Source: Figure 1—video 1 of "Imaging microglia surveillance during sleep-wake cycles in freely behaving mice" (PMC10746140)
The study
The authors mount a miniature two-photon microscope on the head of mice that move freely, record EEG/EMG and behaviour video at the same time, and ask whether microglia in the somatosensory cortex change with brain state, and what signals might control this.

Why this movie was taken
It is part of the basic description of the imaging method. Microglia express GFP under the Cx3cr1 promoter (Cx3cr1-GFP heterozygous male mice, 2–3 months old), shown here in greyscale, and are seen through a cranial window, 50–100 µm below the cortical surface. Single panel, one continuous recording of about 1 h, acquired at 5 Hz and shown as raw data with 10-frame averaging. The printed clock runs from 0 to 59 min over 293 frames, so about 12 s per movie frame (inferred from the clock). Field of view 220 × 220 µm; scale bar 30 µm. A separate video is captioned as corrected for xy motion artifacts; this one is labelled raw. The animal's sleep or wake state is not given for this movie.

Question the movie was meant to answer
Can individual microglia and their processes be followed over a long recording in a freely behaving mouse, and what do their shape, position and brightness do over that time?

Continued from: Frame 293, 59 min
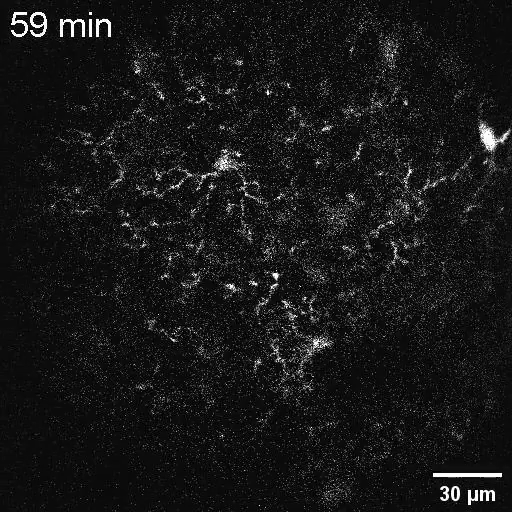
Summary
Microglia monitor the cortex by keeping their somata in place while branched processes extend and retract. In other work, noradrenaline acting through β2 receptors restrains this surveillance [PMC10925421], while THIK-1 channel activity sustains it; blocking P2Y12 leaves it unchanged [PMC5783715]. Here Cx3cr1-driven GFP fills neighbouring cells with largely separate territories, which persist from 0 to 59 min. The somata move together by up to about 13 µm, with brief jumps around 14 and 26–28 min, and keep their relative positions to about 1 µm, so the tissue or field was displaced and no cell clearly migrated.

The best evidence for surveillance is gradual and local. From 2 to 6 min the compact cell's upper lateral process loses about 10 µm while the branch below it stays. Between 33 and 40 min the upper-left cell's descending arm shortens from about 23 to 11 µm. From 43 to 48 min the right-hand cell extends a new process from about 11 to 19 µm. Both of these later changes run at under 2 µm/min. From about 40 min on, the compact cell's outward process lengthens from about 27 to 39 µm. Around 28–30 min a thin beaded strand links the compact cell's arbor to the border of the cell below centre, then breaks up. Faster changes reversed within a frame or two and came from motion blur. No cell turned amoeboid, and no processes converged as in an injury response.

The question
The movie answers this largely. Individual cells can be followed: the same main somata keep nearly the same arrangement throughout, and once the shared sideways shifts are removed the arbors before and after the jumps at 14 and 26–28 min match as closely as in quiet stretches. Larger processes are trackable for tens of minutes and many twigs for several minutes, although single frames are too noisy and sometimes blurred for twig lengths. The harder limit is slow depth drift or tilt: the compact, right-hand, below-centre and upper-left somata dim by roughly 40–70% while the right-edge soma more than doubles in brightness and reveals new processes. Uniform bleaching cannot explain that, so brightness should not be read as a cell response. Sleep–wake effects cannot be judged.

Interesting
1. A bright swelling near the below-centre cell stays within about 1 µm of the same offset from the compact soma from 6 to 57 min, while twigs around it grow, fork and retract. It may be a branch node or a stable contact with a neuron. I am confident that it persists, but its partner is a guess. Z-stacks with labelled neurons or synapses would test this.

2. Cells remodel independently: the upper-left cell withdraws one arm while its sister arm holds, and minutes later the right-hand cell grows a new process while the below-centre cell prunes a twig. Local actin control could let each arbor redistribute its sampling. Confidence is moderate, because slow tilt can mimic part of this. Repeated volumes with a static structural label, then local THIK-1 or β2 perturbation, would separate these.

3. The lower cell borders a large unlabelled area, possibly a vessel, and is branched from the first minute to the last. It is probably a vessel-associated microglia; perivascular macrophages are elongated and lack processes [PMC12216979]. Confidence is moderate for the cell type and low for the vessel. A vascular dye plus P2RY12 and CD206 staining would decide.

